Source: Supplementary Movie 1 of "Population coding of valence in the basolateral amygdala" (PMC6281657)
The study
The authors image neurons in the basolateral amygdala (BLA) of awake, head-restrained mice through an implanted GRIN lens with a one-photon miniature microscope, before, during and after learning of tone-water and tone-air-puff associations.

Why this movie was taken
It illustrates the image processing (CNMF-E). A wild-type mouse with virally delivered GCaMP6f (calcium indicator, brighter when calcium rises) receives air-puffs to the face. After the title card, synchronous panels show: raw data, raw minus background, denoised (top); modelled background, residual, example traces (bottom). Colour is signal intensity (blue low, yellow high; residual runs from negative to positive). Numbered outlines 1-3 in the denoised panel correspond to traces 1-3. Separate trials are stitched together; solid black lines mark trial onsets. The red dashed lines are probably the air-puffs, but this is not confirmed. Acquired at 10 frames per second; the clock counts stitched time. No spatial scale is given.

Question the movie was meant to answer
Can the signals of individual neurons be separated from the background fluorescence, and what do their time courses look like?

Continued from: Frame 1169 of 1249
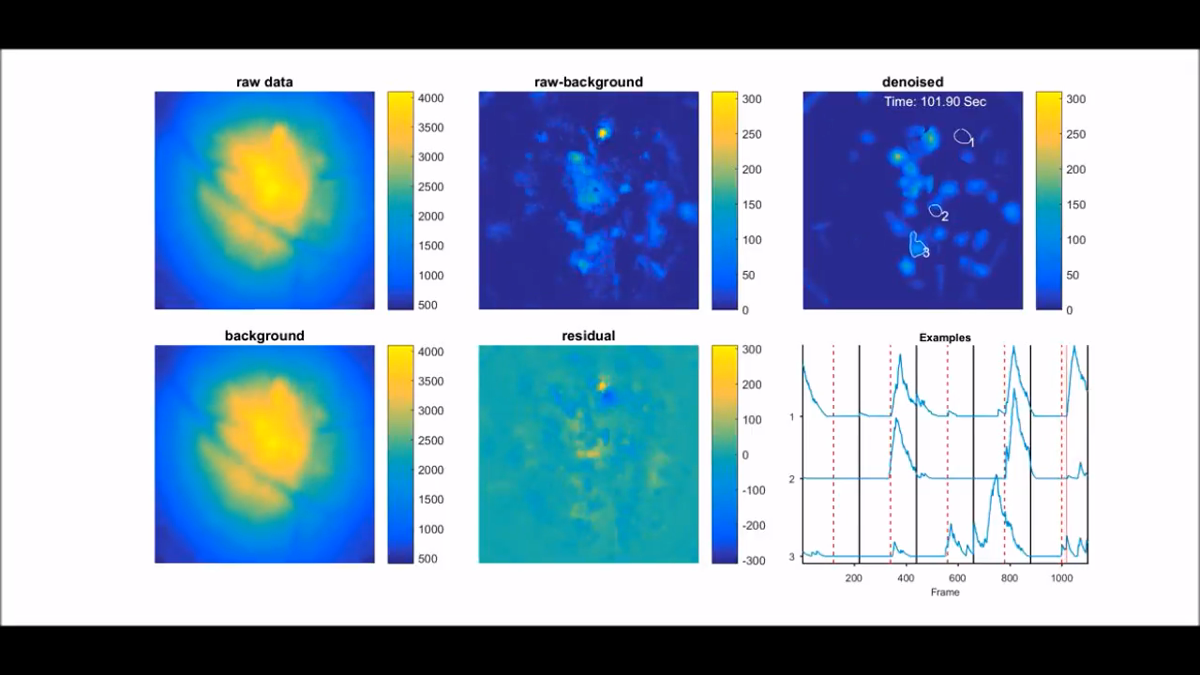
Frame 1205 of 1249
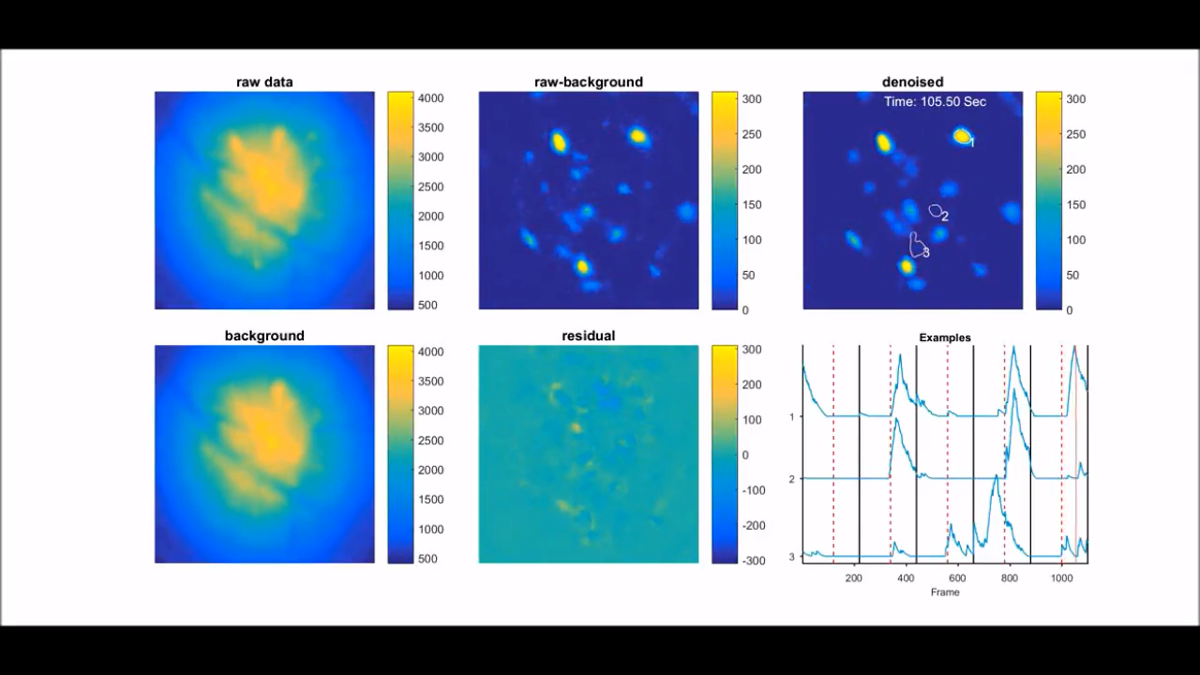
The BLA response to the fifth dashed line, if that line marks a puff, narrows from a diffuse surge into strong calcium signals in a few separated neurons. The cell just below 3 stands out by 102.5 s as neuron 1 begins to fill, and a cell toward the upper left joins by 103.1 s. All three are intense by 104.3 s, with trace 1 at its peak near 105 s, so repeated spiking probably sustains them. The cell just above 2 instead peaks near 103.4 s and wanes, while the cell below 1 stays weak and fades.

Neuron 3 fades, the upper central cell disappears and 2 stays nearly flat. The diffuse signal and much of the residual clear as the somata brighten, so a focus shift might explain part of the surge but not these rises. Neuron 1 also rose after the line on trials two and four, strengthening the case for puff-related recruitment. Its delay from the line is longer here, roughly 2 s, yet on all three trials it starts within about half a second of the field-wide surge. That suggests it follows a network event, whose timing varies with arousal or later movement, rather than direct sensory input.

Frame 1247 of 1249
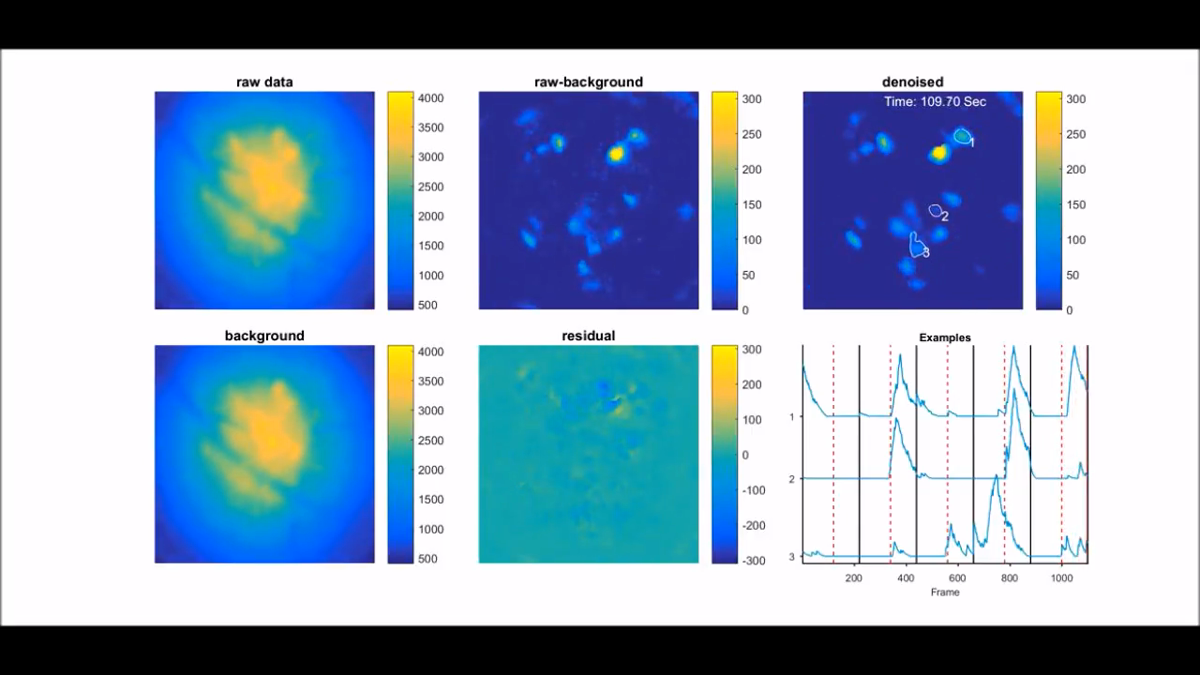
Activity leaves the neurons recruited after the fifth dashed line and passes to an upper central cell adjoining neuron 1, now about 10 s past that line. Neuron 1, the upper-left cell and the one below 3 dim together over 3 to 4 s, probably as spiking tapers and calcium clears. The upper central cell, dark since the line, appears faintly at 107.6 s and is intense by 109.7 s, suggesting a new, sustained burst; the same cell fired late after the third and fourth lines, at 61.6–64 s and near 86.6 s, so this is probably its own ongoing firing. Its rise while neighbouring 1 falls shows little leakage. The cell beside neuron 2 brightens only briefly, near 108.5 s.

Neurons 2 and 3 make small, near-coincident bumps around 107 s, too weak to tell shared input from leftover background. A recurring residual crescent beside the brightest cell again fits an imperfect footprint.

Across five trials, the neurons' distinct time courses support substantial separation from background, though some are missed or misfitted and the fourth-trial surge overwhelms it briefly. Every line coincides, within about 0.3 s, with a jolt of the image. Neurons 1 and 2 show suggestive but inconsistent recruitment afterwards; whether they encode the puff remains unproven.

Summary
BLA neurons receive sensory input and drive circuits for defence and reward seeking. When they spike, calcium enters and GCaMP6f brightens, so each transient is a smoothed report of firing. Throughout the movie, a sparse set of active neurons kept changing, often far from any dashed line: three separated cells burst at about 5–8.5 s, five rose almost together near 41 s, and the most active period began near 70 s. Each line (12, 34, 56, 78 and 100 s) coincided within about 0.3 s with a brief jolt of the image, which supports reading the lines as air-puffs. What followed varied. The background then rose about 6% at 14.8 s, 15% at 34.6 s, hardly at all on the third trial, 25% at 78.8 s and 10% at 101.9 s. Neurons 1–3 stayed flat on the first trial. The second recruited neuron 2, then neuron 1, with peaks about 1.5 s apart. Neuron 3 led at the third but began to rise before the line. Neurons 1 and 2 peaked almost together at 81.5–82 s after the fourth. After the fifth, neuron 1 and two other cells became intense by 104.3 s, then faded by 109.7 s as an upper central cell fired. Similar image shifts also occurred without a line (17.2, 31.3, 46.0, 61.6 s).

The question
Partly, though for many cells the answer is convincing. Raw fluorescence is dominated by broad out-of-focus light, and subtracting it reveals compact somata with their own time courses. Neuron 2 stayed flat beside an active neighbour (27.7–29.5 s), and neuron 1 faded as the upper central cell next to it brightened (107.6–109.7 s; frame 1247). Transients rise over about a second or more and usually decay over several seconds. Separation fails locally: apparently missed neurons stay in the residual (43.0 and 49–50 s), overlapping cells are misfitted (88.4 s, frame 1034; 98.9 s), and the edge arc enters the denoised panel (17.2 s, frame 323). It fails broadly for a moment at 78.8 s, when the centre of the raw field probably saturates and a hole opens in the subtracted image. Searching the residual for undetected cells is a recommended step of the method (PMC5871355). Without independent ground truth, accuracy cannot be judged.

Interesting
First, neuron 1 joins some trials but not others, and the field-wide surge may tell which. It starts within about half a second of the surge on trials two, four and five, even though the surge lags the line by about 2 s on the fifth, and it does little on trials one and three, where the surge is small or absent. A network event gated by arousal or local inhibition could recruit it. I am moderately sure of the association, less of its cause, because a focus shift could also brighten the field. Many confirmed puffs with pupil tracking and a calcium-insensitive reference fluorophore, then silencing of interneurons, would test it.

Second, many transients outlast the usual GCaMP6f decay; neuron 1's initial one took about 8 s to reach baseline. Tapering spiking could hold a brief event in the circuit for seconds, but strong calcium buffering or slow clearance could too. The slow decay is clear, the mechanism uncertain. Simultaneous electrical recording would separate them.

Third, neuron 3's largest transient peaked at 74–75 s, 3–4 s before the fourth line, amid a field-wide rise in activity from about 70 s, and it and two other cells also rose 0.4–0.7 s before the third. These could be spontaneous, movement-related or anticipatory; two events make anticipation very speculative. Randomised puff times, omitted puffs and face video would distinguish these.

